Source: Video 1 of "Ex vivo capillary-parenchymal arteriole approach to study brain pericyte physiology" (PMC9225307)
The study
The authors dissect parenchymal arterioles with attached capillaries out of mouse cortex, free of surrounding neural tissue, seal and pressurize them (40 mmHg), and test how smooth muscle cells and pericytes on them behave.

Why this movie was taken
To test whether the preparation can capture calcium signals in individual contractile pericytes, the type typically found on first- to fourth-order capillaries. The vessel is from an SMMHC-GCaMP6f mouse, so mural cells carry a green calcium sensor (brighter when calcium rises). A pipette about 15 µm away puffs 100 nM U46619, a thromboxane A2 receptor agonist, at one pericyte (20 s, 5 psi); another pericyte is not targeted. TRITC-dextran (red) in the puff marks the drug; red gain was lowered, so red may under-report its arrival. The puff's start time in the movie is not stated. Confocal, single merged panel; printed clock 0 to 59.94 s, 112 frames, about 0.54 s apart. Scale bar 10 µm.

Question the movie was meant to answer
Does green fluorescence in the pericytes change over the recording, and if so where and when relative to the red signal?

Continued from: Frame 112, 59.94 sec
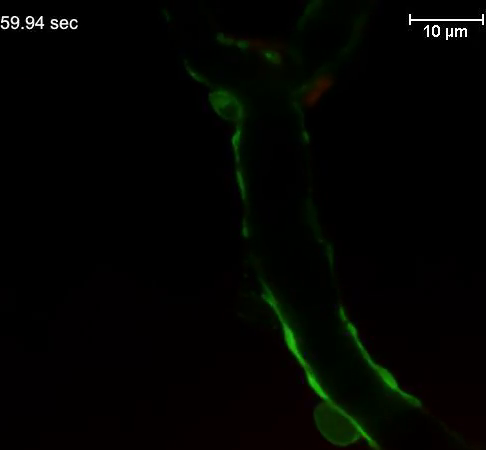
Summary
Contractile pericytes enwrap this pressurized capillary, freed from surrounding neural tissue. GCaMP6f reports their calcium. U46619 activates Gq-coupled thromboxane receptors, releasing stored calcium and promoting calcium entry, which can drive contraction.

Until about 18 s the pericytes were at rest. In the pericyte far from the branch, small rises began at 18.4-19.4 s and one swelling doubled at 20.0 s. Both walls then held about 1.6-2.5 times rest to about 38 s, an underestimate where the signal reached the display ceiling. Brief local flares rode on this plateau, and the large cell body fired separate transients of about twofold at 24.8, 29.2 and 32.9 s. TRITC-dextran haze appeared at about 19 s, peaked near 38 s and then faded, as expected of a 20 s puff. Calcium fell from about 38 s, was near rest by 50 s apart from local flares, and was back at rest at 58.9-59.9 s. The branch pericyte never showed a rise.

The gap between the branch-side halves of the responding processes shrank from 7.8 µm to about 7.0 µm by 34 s and 6.1 µm at 37.3 s. It reopened to 7.2 µm by 38.9 s and to its resting value by 53.5 s.

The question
Yes. GCaMP6f fluorescence rose in the pericyte at the end the haze reached, starting at 18.4-20.0 s, within about a second of the first measurable TRITC-dextran at 18.9-19.4 s. It stayed high while the haze strengthened and fell once the haze stopped rising, faster than the visible dye cleared. The branch pericyte, later touched by a much weaker haze, changed outline without a comparable rise. The movie clearly shows a local, reversible response. It only partly answers the timing: low red gain and the unstated puff start prevent firm ordering. Without a vehicle puff, it cannot separate U46619 from pressure or flow effects.

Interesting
1. The responding segment probably contracted. From about 28 to 34 s its branch-side half narrowed by some 10%, both walls moving inward, while the segment nearer the branch kept its width. The extra narrowing at 36-38 s came with a shift of the whole vessel and reversed within about a second as the haze stopped rising, so movement or the end of the puff's push probably explains that part. In rat slices, U46619 narrows capillaries at pericyte bodies by about 20% (PMC9057602). My confidence in contraction is moderate. Fast z-stacks with a lumen dye, a calcium-insensitive mural marker and a vehicle puff would test it.

2. Calcium events were local. The branch-side end of the opposite process flared at 28.1, 30.2 and 32.4 s, and the first-jumping swelling kept firing until 57.8 s, after most of the cell had recovered. Sites on the two walls did not alternate, so rocking of the vessel is a poor explanation. Repeated store release is likely: in slices U46619 raises calcium-signal frequency more than fourfold in ensheathing pericytes (PMC8294852). My confidence is moderate for the events, low for the source. Store depletion and calcium-channel block would separate release from entry.

3. The large body's transients involved rim and interior together while its outline barely moved, so calcium rose there in reality and was not merely brought into focus. Whether the interior signal is nuclear is uncertain. A nuclear dye and volumetric imaging would test it.

